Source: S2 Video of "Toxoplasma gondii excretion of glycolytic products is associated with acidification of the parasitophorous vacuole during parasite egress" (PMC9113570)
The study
Toxoplasma tachyzoites multiply inside a membrane-bound parasitophorous vacuole in a host cell, then break out (egress). The authors put a pH-sensitive fluorescent protein into the vacuole and image living infected cells to measure vacuole pH before and during egress.

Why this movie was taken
Most of the experiments trigger egress with drugs; this one films late infection, about 50 h after inoculation, with no inducer added. The host cell is a human foreskin fibroblast (HFF). The parasites are wild-type RH expressing ratiometric pHluorin in the vacuole (RH-RatpH). Each frame is a false-coloured ratio of fluorescence excited at 410 nm over 470 nm; a lower ratio means lower pH. The colour bar runs from 7 (black, red) through green and blue to magenta, yellow and white (9); it carries no unit but is presumably pH. Areas with little pHluorin would be expected to give a noisy ratio. Single panel, one frame every 10 s, 30 frames; no printed clock or scale bar.

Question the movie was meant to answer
Does the pH inside the vacuole change or stay steady around the time parasites leave on their own, and if it changes, when and where?

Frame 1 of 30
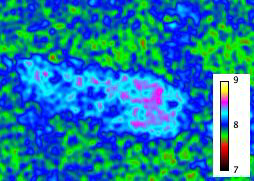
Toxoplasma tachyzoites late in infection occupy a parasitophorous vacuole, a compartment they built inside the fibroblast and in which they divide. The pHluorin they secrete fills the space around them, so the 410/470 ratio reports the pH of that lumen. From other work, the vacuole membrane lets small molecules through (PMC10409377), so lumenal pH should depend on both host cytosol and parasite proton export. At egress, parasite calcium and cGMP signalling drives microneme secretion and motility, and the secreted perforin-like protein PLP1, which binds membranes better at low pH (PMC4223073), helps break the membrane. With no inducer here, any pH shift would come from the infection's own programme.

At the start the vacuole appears intact and reads about 0.3 units more alkaline than its surroundings. Its lumen averages about 8.3 in the broad end, with peaks near 8.5, and about 8.2 in the narrow end, which could be part of the same vacuole or a neighbouring one. Small low-ratio pockets inside are probably parasite bodies excluding the reporter, though weak signal could also produce them. The surrounding host cell and medium carry little pHluorin, so their speckle is not a pH measurement. Readings near 8.5 lie at the top of pHluorin's published calibration, 5.5 to 8.5 (PMC3086926), so change over time will be more informative. No parasite has visibly left.

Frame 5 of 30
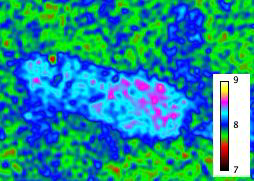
The vacuole holds its lumenal pH roughly steady over these 40 s, and the parasites stay enclosed. The broad end keeps averaging about 8.3 with peaks near 8.5, and the narrow end about 8.2. A mild dip at 20 to 30 s occurs in the surroundings too and is gone by 40 s, so it is an imaging shift rather than the start of acidification. A stable pH suggests that proton export by the parasites and exchange with host cytosol across the permeable vacuole membrane are still in balance. The outline keeps its shape, with no parasite visibly pushing out, so there is no sign yet that the egress motor has started.

Most of the low-ratio pockets I took for parasite bodies change between frames, so many are probably noise; one in the narrow end persists and is a better candidate. A small low-ratio spot also persists on the vacuole's edge near that end. It could be an acidic host organelle or simply a place with little reporter, and it does not spread into the lumen.

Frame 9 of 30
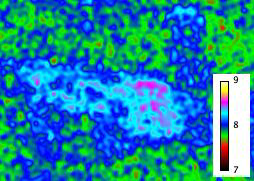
The vacuole still holds its alkaline lumen and its shape at 80 s, so acidification has not visibly begun. The broad end averages 8.3 from 50 to 80 s, as it did at the start, and the narrow end stays at 8.2. Fewer places peak near 8.5 at 70 to 80 s than at 60 s, but no fewer than at 30 s, and the strip joining the two ends dips by only about 0.05 along one side. A notch on its other side was already there in the first frames. These changes are within earlier flicker, so I would not read them as parasites rearranging or as reporter leaking. More than a minute of steady pH suggests that the parasites have not yet changed their proton handling, or that the permeable vacuole membrane still buffers it.

A ragged zone reading about 8.0 to 8.2 beside the narrow end changes shape but was already present, so it is not proof of leakage. No individual parasite can be followed out.

The low-ratio spot at the edge persists, weaker at the end, without spreading inward, so it does not look like a source of acidification.

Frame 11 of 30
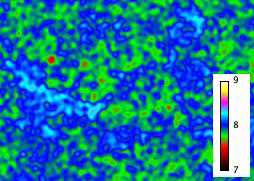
The vacuole abruptly loses its high-pH lumen, and the change is now far beyond flicker. The broad end averages 8.3 at 80 s, 8.1 at 90 s and just over 7.9 at 100 s. The narrow end follows about 10 s later: it is unchanged at 90 s and about 8.05 at 100 s, where an oblique strip along one side still reads near 8.2. A change therefore runs from the broad end toward the narrow end within about 20 s, as if parasites in one part were activated first or protons spread through a connected lumen.

Two processes could produce it. The lumen may be acidifying, perhaps as activated parasites export protons, which would favour PLP1 activity. Alternatively, the membrane may have opened and let pHluorin escape. At 100 s the broad end matches the reporter-poor surroundings in ratio, so that value alone cannot separate the two. Its readings still flicker less between frames than the surroundings do, a weak hint that reporter remains. No parasite can be followed leaving.

The low-ratio edge spot strengthens to about 7.5 but remains small, so it still doesn't look like the source.

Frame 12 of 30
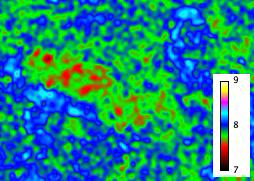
The vacuole now reads below its surroundings in a connected zone, which favours real acidification over simple loss of reporter. At 110 s, patches near 7.5 in a matrix of about 7.7 fill the area between the low-ratio edge spot and the oblique strip, and the former broad end keeps falling, to about 7.8. Dilution alone should stop at the level of the surroundings; instead the ratio passes through it. The zone lies almost entirely within the vacuole's earlier outline, edging past it only slightly on the side of the edge spot, so the vacuole's contents are acidifying roughly in place. The strip shortens and averages about 8.05, still the last part to fall.

Proton export by activated parasites could do this, and would favour PLP1. Spilling of pHluorin into more acidic host cytosol looks less likely, because the low ratio does not spread away from the vacuole. Parasites moving between the two excitations could still create adjacent high and low bands. No parasite can be followed out.

I had judged that the edge spot does not spread; it now borders the acidic zone, but patches appeared at several sites within one interval and the broad end fell first, so it is unlikely to be the source.

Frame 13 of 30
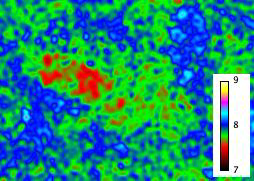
The acidic zone is consolidating, so the drop in ratio is a sustained state of this region. Between 110 and 120 s the separate patches near 7.5 merge into larger blocks between the edge spot and the surviving strip. They grow in area, nearly doubling where the ratio is lowest, but not in depth. The former broad end levels off at about 7.8, some 0.5 below where it began, so the fall there is almost over. Persistence over two frames weakens my idea that parasite motion between excitations made these bands.

The strip fades to about 8.0, barely above its surroundings, so the last alkaline lumen is probably acidifying, draining or being displaced. The ragged zone beside it has not risen relative to the field, so it gives no evidence of escaping reporter.

The low ratio still fills the vacuole's earlier outline rather than spreading into the host cell. That fits proton export by activated parasites into a vacuole that still holds its reporter better than a spill into acidic host cytosol, though neither pump nor membrane is imaged. The edge spot is now just one patch among several, with no sign of a front spreading from it. No parasite can be followed out.

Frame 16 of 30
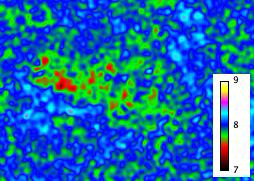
The acidic zone outlasts the abrupt collapse but begins to break up. Its merged block persists at 130 s and thins and gains gaps at 140 s. At 150 s it looks still more scattered, with remnants near 7.5, but the ratio rises by almost 0.1 across the whole field in that step; measured against the surroundings, the zone is no weaker than at 140 s. The break-up at 140 s is therefore the real change, and most of the apparent recovery at 150 s is an imaging or background shift.

The former broad end stays slightly below its surroundings but flickers more from frame to frame, now more than the field does, whereas the intact vacuole flickered less. That would fit parasites moving about or reporter being lost from the vacuole after it acidified, although neither can be seen directly.

The alkaline band bordering the zone reads higher at 150 s only because the whole field rose. Relative to the surroundings it stays faint, so it had already lost most of its excess by 120 s. No parasite can be followed out.

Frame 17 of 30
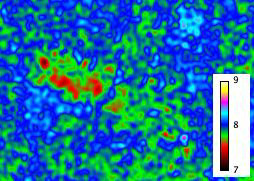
The low-ratio state persists near the former edge spot. Between 150 and 160 s its scattered remnants join into a thicker band near 7.4 to 7.5, while the patches toward the former broad end thin to one wedge and a few specks. The wider field drops only slightly in this step, so the thickening is mostly local. The former broad end as a whole remains a little below its surroundings, so acidity has not left it. Remaining parasites may still be exporting protons near the edge spot, or pHluorin may sit in acidic material there; the ratio cannot tell these apart. The alkaline area beside the band averages about 8.1, only about 0.1 above the field.

Near the former broad end, small low-ratio streaks appear beside an isolated spot near 8.6. A parasite moving between the two excitations could make such a pair, and similar spots appear in the same study's ionomycin-triggered movie around the time the vacuole's signal spreads outward. Noise where reporter is scarce could do it too; one frame can't show egress.

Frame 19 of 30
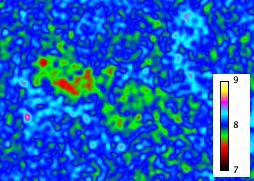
The low-pH state persists near the former edge spot, where the reporter's environment stays distinct from its surroundings even as the whole field drifts. At 170 s the core is a compact block near 7.4, and several patches near 7.5 reappear toward the former broad end. By 180 s those patches are back to about 7.7, while the core narrows to a short bar. The ratio also rises across the field in that step, by about 0.06, and against the surroundings the low zone loses only about a tenth of its area, so most of this apparent recovery is an imaging shift, not protons leaving.

The lasting core could mean that parasites remain there and keep supplying protons, that the acid is slow to escape, or that pHluorin is held in acidic material; nothing here reports which. The alkaline area beside it stays about 0.1 above the field. Within it, an isolated point near 8.5, first clear at 130 s, stays in one place, so it is not a moving parasite.

The streaks and bright spot I considered as a moving parasite are gone by 170 s, which makes noise likelier. No parasite can be followed out.

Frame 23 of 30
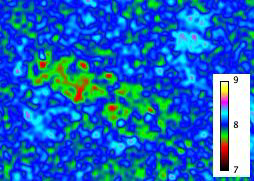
The former vacuole region settles into a lasting low-pH state, with no clear recovery more than 100 s after the collapse. From 180 to 220 s the core stays near 7.4 to 7.6, but its lowest part keeps changing shape: it weakens at 200 s, thickens into a block at 210 s and becomes a branched patch at 220 s. No point deepens steadily, so these changes are probably noise or small movements of the contents, not new waves of acidification. The small low-ratio spot at the zone's outer end is the former edge spot, which can be followed from frame to frame as it shifts slowly outward and toward the alkaline area. The isolated alkaline point nearby stays put, so this shift is not stage drift.

Patches toward the former broad end come and go, leaving that side only weakly acidic, less than 0.1 below its surroundings. The plateau fits continued proton export by remaining parasites, or reporter equilibrated with a lower-pH host cytosol after the membrane opened. The alkaline area alongside persists faintly. A separate one beyond the vacuole reads 8.2, but it was about as far above the field before the collapse, so it is probably not escaped reporter. No parasite can be followed out.

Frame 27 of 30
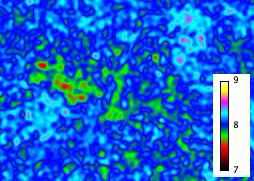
The vacuole's remains hold their low pH, two and a half minutes after the collapse. The core stays near 7.4 to 7.6 from 220 to 250 s, and the area below the surroundings does not shrink over that time. At 260 s the core becomes narrower and more broken and the low area falls by about a quarter, but this is one frame, so it may be noise rather than the start of recovery. The small spot at the zone's outer end persists.

Toward the former broad end the visible patches thin by 230 to 240 s, yet that end as a whole stays just under 0.1 below its surroundings, so it too remains weakly acidic. I said patches there come and go, but one between it and the core lasts through all five frames, weakening to about 7.6 to 7.7 by 260 s. It may mark a fixed pocket of reporter, a remaining parasite or a residual body.

The persistence suggests that acid is either still supplied or slow to leave; dispersing reporter would be expected to bring the region back toward the level of the field. The alkaline areas beside and beyond the zone persist with changing outlines, and no parasite can be followed out.

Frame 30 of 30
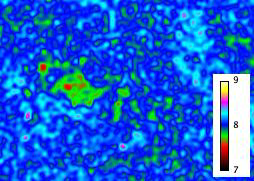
The former vacuole ends the movie still low in pH, about three minutes after its collapse. The core deepens and thickens to about 7.4 to 7.5 at 270 s, broadens at 280 s, and is a compact, milder patch near 7.6 to 7.7 at 290 s, with the smallest low area since 140 s. A lower field at 280 s and a higher one at 290 s explain part of this, so a late recovery is possible but not shown. The small spot at the outer end persists throughout, probably marking trapped reporter or a host or parasite structure.

Toward the former broad end, a spot near 7.4 at 270 s lies where the lasting patch has been, so it is that patch deepening rather than something new. Another lies farther out at 280 s only; a motile parasite could do this, but so could noise.

Overall, lumenal pH in the broad end averaged about 8.3 to 80 s, fell to about 7.8 by 110 to 120 s, and stayed low without inducer. The fall filled the vacuole's unchanged outline and passed below the surroundings before the zone broke up from 140 s. That fits natural acidification before the reporter disperses, but with no exit or membrane rupture visible, the movie alone can't fix the moment of egress.

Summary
*Toxoplasma* tachyzoites divide inside a vacuole whose pH depends on proton export by the parasites and, because its membrane passes small molecules, on exchange with host cytosol. In other work, low pH enhances membrane binding by PLP1, the secreted protein that helps break this membrane, and egress is reduced by a P-type ATPase inhibitor (PMC4223073).

Here the vacuole held an alkaline lumen from 0 to 80 s, averaging about 8.3 in its broad end (peaks near 8.5) and 8.2 in its narrow end. The broad end then fell to 8.1 at 90 s, just over 7.9 at 100 s and 7.8 at 110–120 s; the narrow end followed about 10 s later. At 110 s a connected zone read below its surroundings, with patches near 7.5, almost all of it within the vacuole's earlier outline. It consolidated at 120 s, broke up from 140 s, and persisted as a changing core, about 7.6–7.7 at 290 s. Parasite proton export could explain this; reporter spilling into acidic host cytosol fits less well, because the low ratio barely spread beyond the vacuole. No parasite could be followed out.

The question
This movie answers in large part. The pH reported in the vacuole is steady at first (frames 1–9), then falls by about 0.5 in the broad end without inducer, between 80 and 120 s (frames 9–13), and does not return to its starting value (frames 13–30). The fall starts in the broad end and reaches the narrow end last, where the lowest lasting values lie. The field drifts upward, so drift cannot explain the fall; it does explain most of the apparent recovery at 150 and 180 s. Frame 11 alone is ambiguous because the broad end matches reporter-poor surroundings, but the ratio then passes below them, which dilution would not do. The same study's drug-triggered movies show a similar order: the vacuole acidifies in place, by about 0.4 with zaprinast up to the marked egress, and with ionomycin the signal spreads beyond the outline only afterwards. Here the acidic zone likewise forms in place, and the signal becomes more broken and unsteady from about 140–150 s. Acidification before reporter loss is therefore the better reading, but neither membrane rupture nor parasite exit is visible, so the moment of egress remains open.

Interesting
1. The fall moves from broad to narrow end in roughly 15 s, yet the lasting low-pH core forms toward the narrow end. Parasites in one part may be activated first, with others remaining longest at the far end, or neighbouring vacuoles may fire in turn. The order is clear, though frames are 10 s apart; its cause is uncertain. A vacuole-membrane marker with labelled parasites would test this.

2. A small low-ratio spot on the vacuole's edge before the collapse can be followed to the end as one object. It deepens from about 7.6–7.7 to 7.4 as the lumen falls, and shifts slowly while a nearby alkaline point stays still. It could be a host lysosome or a residual parasite body. Its continuity is fairly sure, its identity a guess. LysoTracker and single-channel images would help.

3. Alkaline areas lie beside the narrow end and beyond the vacuole. They seem to grow, but relative to the field they stay within about 0.1–0.15 units from first frame to last, so they are probably background or neighbouring structures made conspicuous by drift, not escaped reporter. Raw intensities, an inert lumenal dye and a host-cytosol pH sensor would settle this.

